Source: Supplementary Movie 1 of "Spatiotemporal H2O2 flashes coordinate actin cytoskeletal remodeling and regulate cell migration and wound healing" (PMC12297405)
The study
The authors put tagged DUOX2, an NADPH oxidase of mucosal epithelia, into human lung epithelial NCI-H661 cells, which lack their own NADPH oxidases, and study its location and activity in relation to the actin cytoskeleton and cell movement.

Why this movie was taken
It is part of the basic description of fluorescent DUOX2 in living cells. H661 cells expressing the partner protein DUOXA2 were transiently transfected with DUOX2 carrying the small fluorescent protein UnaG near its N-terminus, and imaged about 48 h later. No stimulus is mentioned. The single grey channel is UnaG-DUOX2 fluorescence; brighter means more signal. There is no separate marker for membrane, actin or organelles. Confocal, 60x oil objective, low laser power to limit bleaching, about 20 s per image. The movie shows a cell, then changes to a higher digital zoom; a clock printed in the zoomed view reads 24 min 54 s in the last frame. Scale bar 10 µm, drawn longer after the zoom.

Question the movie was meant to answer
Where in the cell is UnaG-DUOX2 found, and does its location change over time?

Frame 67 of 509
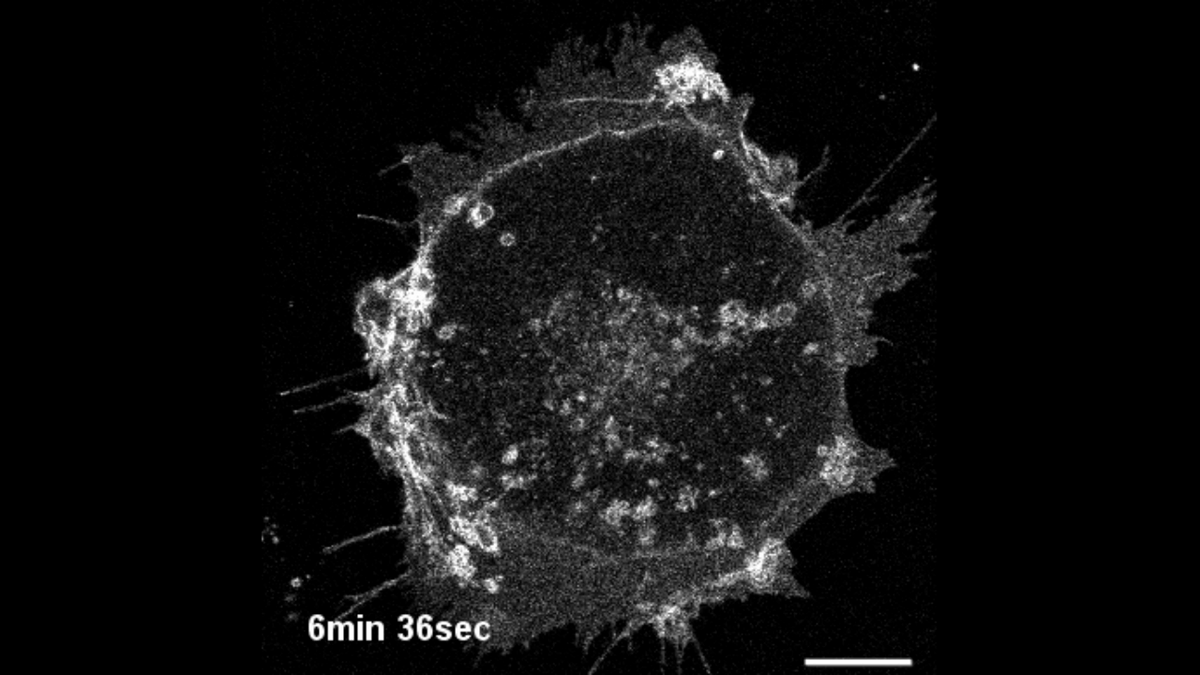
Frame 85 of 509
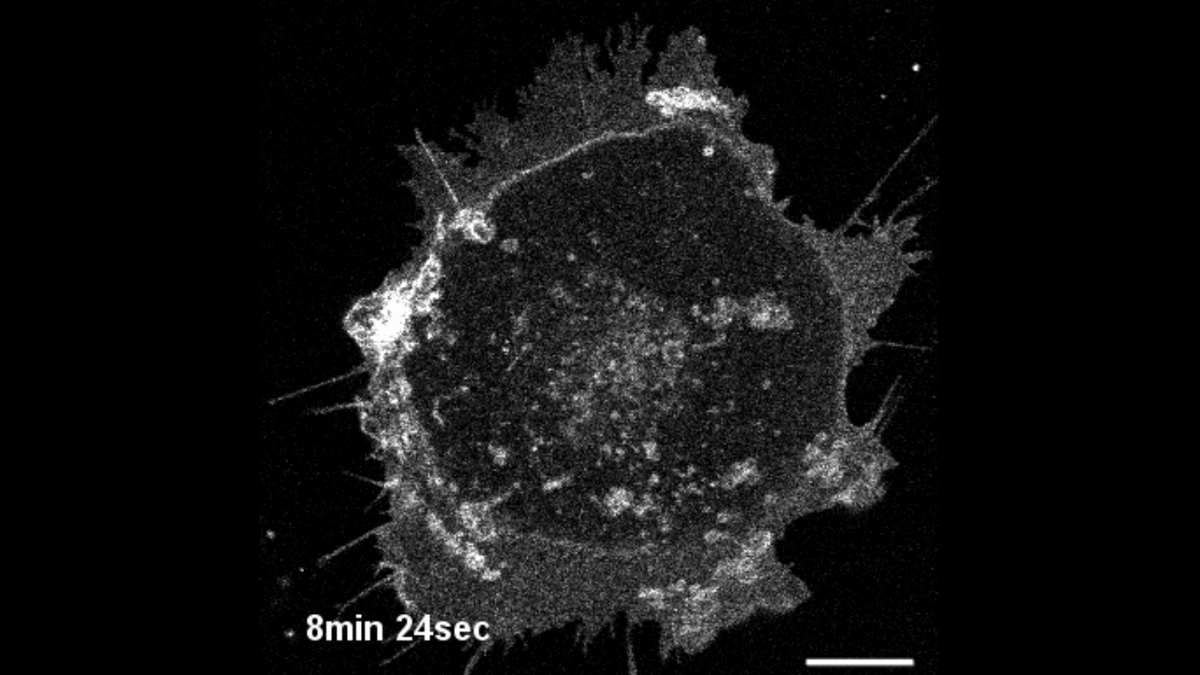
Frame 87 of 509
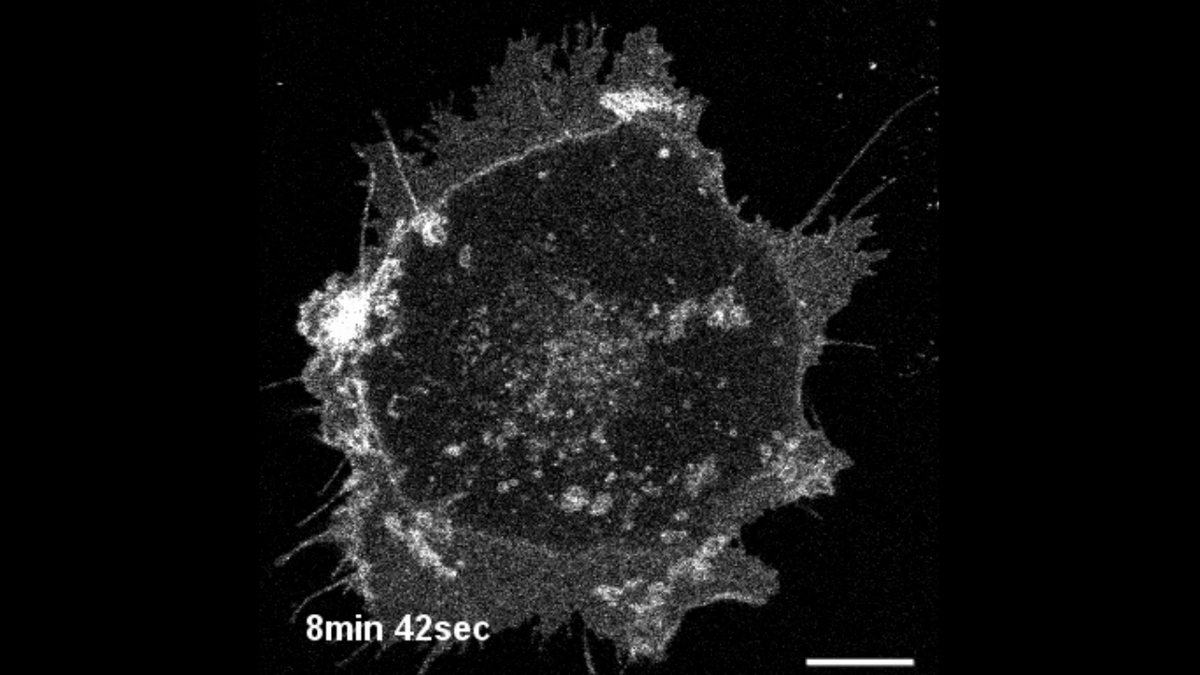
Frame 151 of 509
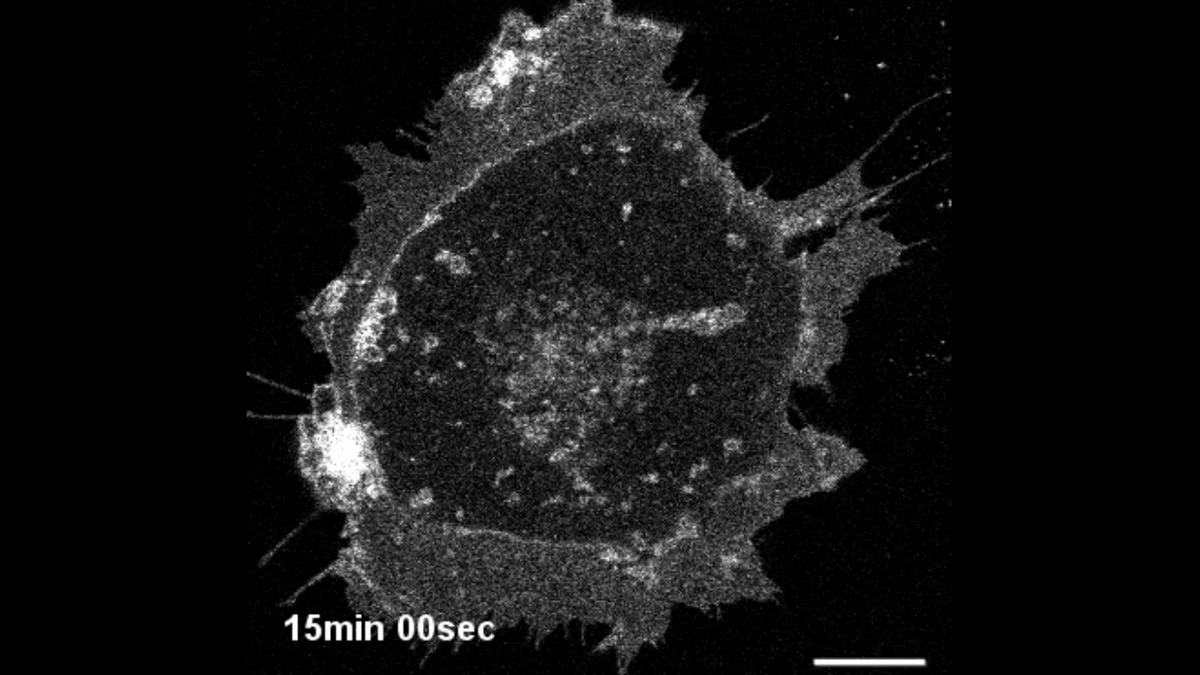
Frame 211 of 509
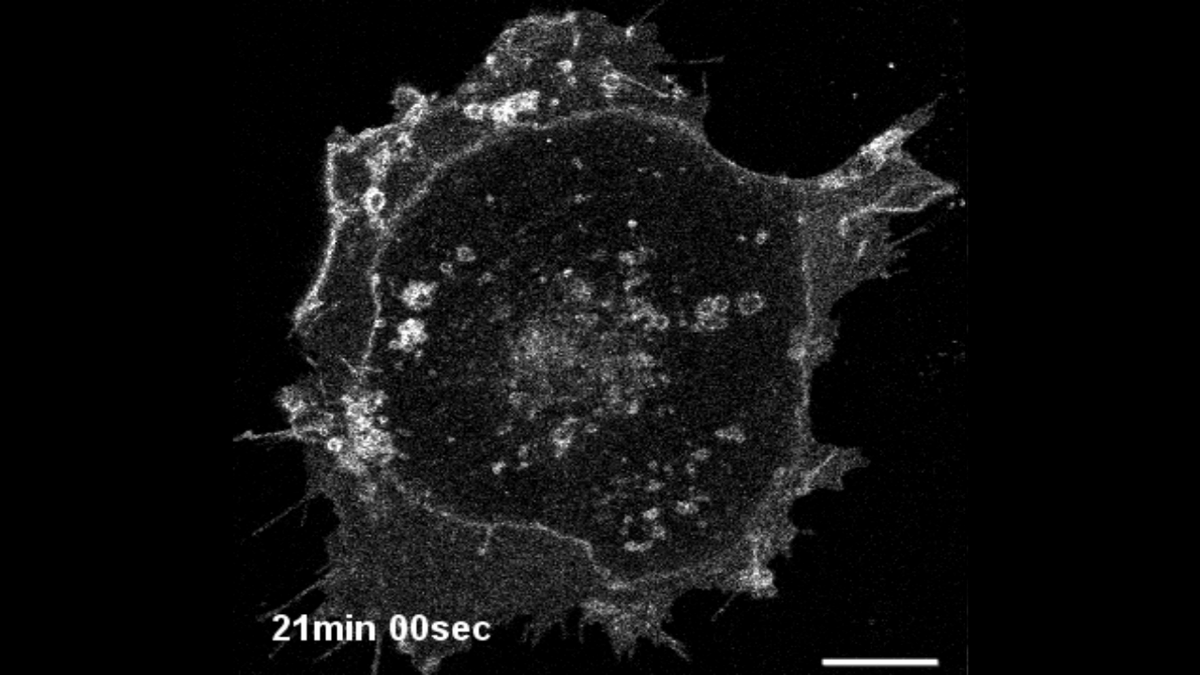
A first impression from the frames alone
A surface ruffle carrying DUOX2 is followed from the lamella to the cell interior. Seen: an arched fold at the upper corner packs into a ring-filled band by about 6.5 min. It drifts rearward while flat lamella stays ahead of it, straddles the body border near 11 min, lies beneath an unbroken border line by 12 min 54 s, and is 2-3 µm inside by 14 min 24 s. Inference: this is probably macropinocytosis with no stimulus named. It would move DUOX2's H2O2-releasing side from the medium into a vesicle lumen. The two views show one event, so it counts once, and sealing is not resolved.

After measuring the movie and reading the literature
Ruffle rings carry part of DUOX2 inward
In one cell, one of two membrane ruffles followed that carried the enzyme DUOX2 collapsed into rings about 1.4 µm wide that moved under the cell-body edge, but about seven-eighths of the patch's signal was gone by then, and the paper already reports that surface DUOX2 is taken into vesicles of this size.

The mechanism cannot be tested in this movie: there is no fluid tracer, outside-only label, z-stack, inhibitor or H2O2 channel, and only one cell.

What is seen holds. At the upper corner an arched, DUOX2-rich fold rises at the lamella edge, packs into a bright mass and then into a band of rings about 1.4 µm wide. The band drifts back while flat lamella persists ahead of it. The file shifts the view by 43 px at frame 87 and zooms slowly, so I measured against a debris spot outside the cell. Between frames 87 and 144 the band moves about 3 µm inward; the cell-body border moves outward about 1 µm. A continuous border ridge lies above the rings from about frame 129, and the rings are about 2.4 µm inside it at frame 144.

Crossing is not automatic. Of two upper ruffles followed, one sent rings inside; rings of the later one stayed in the lamella. A third group, on the left border, crossed and stayed fairly bright, but I did not trace it back to a ruffle. Movie 5, the one other informative movie opened, shows a ruffle collapsing rearward without rings entering.

The traced band also loses most of its signal: 71% of the frame-87 value before it passes the border and 87% by frame 144, with only dots after 153. A second measure gives 86%. Total image signal is flat, so this is not bleaching. The missing part may have flattened into the surface, been recycled or left focus. The left cluster kept 50-79%, so this loss is not a rule.

Ruffle-derived uptake, probably macropinocytosis, is the best reading (about 65%). It fits published sequences in which one ruffling patch makes several macropinosomes that then pass through cortical actin. Sealing and lumen-facing H2O2 are inferred. Open pockets, or recycling vesicles gathered under a ruffle, remain possible.

The source paper already states the central point from this movie: DUOX2 stays about 2 min on the surface and is then internalized into larger vesicles, sized at 1.4 µm and with EEA1, SNX4 and RAB11 on large vesicles. It also reports DUOX2 on EGF-induced dorsal ruffles. I found no mention of macropinocytosis. I viewed Figs 1 and 4 but not the supplementary panels. Oxidases riding into endosomes are known for Nox1 and Nox2. This is a new case of a known kind, of modest interest.

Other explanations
1. Open pockets or folds still joined to the surface: about 18%. For: no sealing marker, rings stay clumped, most signal is lost as if flattened back. Against: later 2-3 µm inside with dark cytoplasm between.
2. Recycling or secretory vesicles gathered under the ruffle: about 12%. For: the paper reports vesicle traffic to extending areas and RAB11/SNX4 on large vesicles; small rings already sat under the fold at frames 36-54; the left cluster's origin is unknown. Against: the upper mass is continuous in time from the edge fold.
3. Folds on top of the cell body: about 5%. Against: rings are sharp while border and lamella stay in focus; no z-stack excludes it.
4. Border advance, view jump, zoom or bleaching as main cause: rejected; border about 1 µm against band about 3 µm, debris-registered, flat total signal.

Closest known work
Nearest: PMC12297405 (opened, source): same movie, surface DUOX2 internalized into 1.4 µm vesicles. Left as new: tracing one ruffle to rings across the border, and the large signal loss on the way; not the internalization itself.
PMC8355319 (opened passages): constitutive ruffling in macrophages; one ruffle area can yield several macropinosomes; with PI3K blocked, apparently closed ruffles collapse back. Same shapes; other cells, no DUOX2.
PMC8590015 (opened passages): new macropinosomes from ruffles pass through dense cortical actin in RPE1 cells. Same route; no oxidase.
PMC13406137 (opened passages): NOX2 superoxide drives PMA-induced macropinocytosis in neutrophils; stimulated, other isoform, not followed as cargo.
PMC11504029 (opened passages): review; internalized membrane carries Nox2, which releases superoxide into the endosome lumen. Same topology.
PMC11555622 (opened, word search only): DUOX apical sorting; no match for endocytosis terms.
PMC9012786, PMC7751761 (search abstracts only): PIEZO1 agonist blocks EGF macropinocytosis; NOX2 in early endosomes.

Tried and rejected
First border fit scattered by tens of pixels, sometimes placing the band on the wrong side; replaced by the kymograph and a restricted ridge search, which is itself limited by its window. First intensity tracker lost the band at several frames; replaced by a fixed box on a hand-guided track. One zoom crop missed the band, redone. Rejected as causes: view jump, slow zoom, repeated frames, bleaching, saturation, border movement alone. Dropped on checking: calling the left cluster a second ruffle event (its origin was not traced) and a general claim of partial retention. Searches on DUOX2 with macropinocytosis, endocytosis or ruffles and on H661 dextran uptake gave no direct match.

